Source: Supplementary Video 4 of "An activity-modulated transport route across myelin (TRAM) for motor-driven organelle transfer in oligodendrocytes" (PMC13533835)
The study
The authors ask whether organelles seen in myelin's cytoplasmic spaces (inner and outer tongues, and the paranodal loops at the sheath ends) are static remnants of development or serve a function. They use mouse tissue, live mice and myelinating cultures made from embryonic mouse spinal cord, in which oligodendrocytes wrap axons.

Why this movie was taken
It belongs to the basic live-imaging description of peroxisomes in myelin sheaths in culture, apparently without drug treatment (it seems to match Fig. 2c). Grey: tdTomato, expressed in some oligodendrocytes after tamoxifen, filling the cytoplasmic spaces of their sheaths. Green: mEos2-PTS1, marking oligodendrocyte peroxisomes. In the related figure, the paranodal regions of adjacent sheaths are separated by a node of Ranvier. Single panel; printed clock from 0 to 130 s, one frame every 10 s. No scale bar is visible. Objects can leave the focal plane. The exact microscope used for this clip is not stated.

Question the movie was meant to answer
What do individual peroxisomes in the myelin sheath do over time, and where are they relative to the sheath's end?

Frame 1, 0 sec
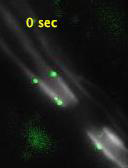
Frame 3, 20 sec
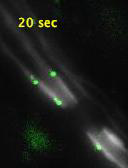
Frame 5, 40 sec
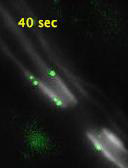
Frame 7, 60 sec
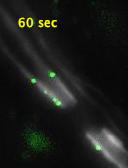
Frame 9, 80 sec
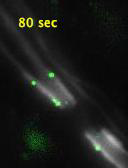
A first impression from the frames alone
Arrival is followed by departure at two successive parking sites, as in a one-in, one-out relay. Frames show: a newcomer halts behind the parked entrance peroxisome (20-40 s), the two spots become one (50 s), then one spot remains and a dim spot lies farther toward the node (60 s). At the pair, the marker signal swells at 70 s and a faint spot is present beside it at 80 s. At both places the site returns to about its earlier occupancy. Inference: either one small organelle passes parked ones in a narrow channel, or an arriving peroxisome displaces or frees a resident at an occupancy-limited site. Displacement would make the traffic a relay of exchanges. Two examples, each blurred by overlap and 10 s sampling, cannot separate these.

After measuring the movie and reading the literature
Moving peroxisome passes parked ones, not a relay
In this movie one small peroxisome pauses behind a parked one and most likely slips past it, and then past a parked pair, on its way around the myelin sheath's end, as the authors already describe when they say that moving peroxisomes often cross paths with stationary ones.

What cannot be decided comes first: organelle identity was not tracked by any label, the passing happens between 10 s frames, and one traveller cannot show whether departures follow arrivals more than chance.

The first reader's sequence is real. A small peroxisome runs about 13 px between 10 and 20 s, creeps at 20-40 s behind one parked at the entrance, overlaps it at 50 s, and a dim spot lies beyond it at 60 s. At 70 s the parked pair brightens by ten times its earlier scatter, and a dim spot then crosses to the opposite wall. An unvisited peroxisome and the red sheath do not jump at 70 s.

Passage or exchange? At the entrance, brightness helps, because the mover shows about half the displayed brightness of the resident. The site reads 1968 ± 48 before and 1966 ± 47 after; the spot going onward averages 991, close to the 889 that arrived. Pasting the mover into the site as a control gives 828-1246, so a swap would have been seen. That makes passage much more likely at this one site. At the pair, signal rises by about one mover for one frame; green chroma and spacing then return, but luma stays 9-16% high, so a swap with the dimmer member remains open.

Several measurements are less tidy. The 50 s overlap adds only a third of a mover, the entrance dims 9% by 100-130 s against about 3% for the unvisited peroxisome, and the mover-resident contrast shrinks in wider apertures.

Of three other movies opened, Video 3 shows one mover slowing above a parked cluster, overlapping it at 80 s, beyond it at 90 s, and reaching a second resident at 100 s. Both sites persist (2 of 2), but only the second keeps its brightness; the cluster stays raised afterwards. Mover and residents are too alike there to tell passage from exchange. Videos 5 and 6 gave no clear test.

The paper reports the event. Its Fig. 2c legend describes one traveller among stationary peroxisomes, and the Extended Data Fig. 2A legend says motile peroxisomes often cross paths with stationary ones, citing these videos. The figure images were not available. In axons, mitochondria likewise pause near parked ones and usually continue (PMC6579510). No relay or occupancy limit was found in the source.

What remains is modest: for two encounters of one organelle, brightness favours passage, clearly at one. The cause of the pause is untested. Low interest.

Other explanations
1. Exchange at the entrance (resident leaves, newcomer stays): about 3%. For: the site spot lies back toward the internode at 60 s (-0.88 px along the wall, from +1.31 at 40 s), and dims 9% by 100-130 s. Against: it is at +0.37 by 70 s and wanders as far (-1.03, -1.74) at 100-110 s with no arrival; the immediate halving that a swap predicts is absent.
2. Exchange at the pair only: about 7%. For: one member is dimmer, the overlap is unresolved at 70 s, and pair luma does not fully return. Against: chroma and spacing return. No swap simulation was made for the pair.
3. Arriving and departing spots are different peroxisomes entering and leaving focus: about 4%. For: single plane, spot nearly lost at 80 s. Against: one ordered path, similar brightness.
4. Fusion and fission, or a gain, focus or codec artefact making the swelling: about 1%. Against: unvisited peroxisome and red signal do not jump at 70 s.

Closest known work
PMC13533835 (source, opened at passages): the same event, motile peroxisomes crossing stationary ones. Left over: brightness bookkeeping at two encounters.
PMC6579510 (opened at passages): tracked mitochondria in zebrafish axons pause more near a stationary mitochondrion, act as if meeting roadblocks, and usually continue in the same direction after a pause. Same: slowing near a parked organelle, then going on. Differs: mitochondria, axon, many tracks; no one-in, one-out exchange in the passages read.
PMC13202839 (opened at passages): circulating dense-core vesicles in fly terminals, some captured. Same: transit and capture at sites. Differs: vesicles, neurons, no one-for-one exchange in the passages read.
PMC6333918, PMC5888202, PMC2975642 (not opened, abstracts only): late endosomes pausing on mitochondria; peroxisome motility and its tethers in other cells.

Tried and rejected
Free-width Gaussian fits of the pair: from 90 s widths hit their bound and flux rose falsely; replaced by apertures and fixed-width fits. Two-spot fits at 20-40 s absorbed wall signal and were not used. Push-back of the resident at 60 s: equal excursions occur without arrivals. Apertures of 2, 2.5, 3 and 4 px: the site holds within 2.5% in all, but mover contrast shrinks with size. Video 3 as a brightness replication: mover and residents too similar, and the first cluster stays raised, so my earlier statement that Video 3 residents are unchanged is narrowed to 'still present'. Video 6 frame by frame: repeated visits to one corner at the sheath end, spots merging, no clear test.

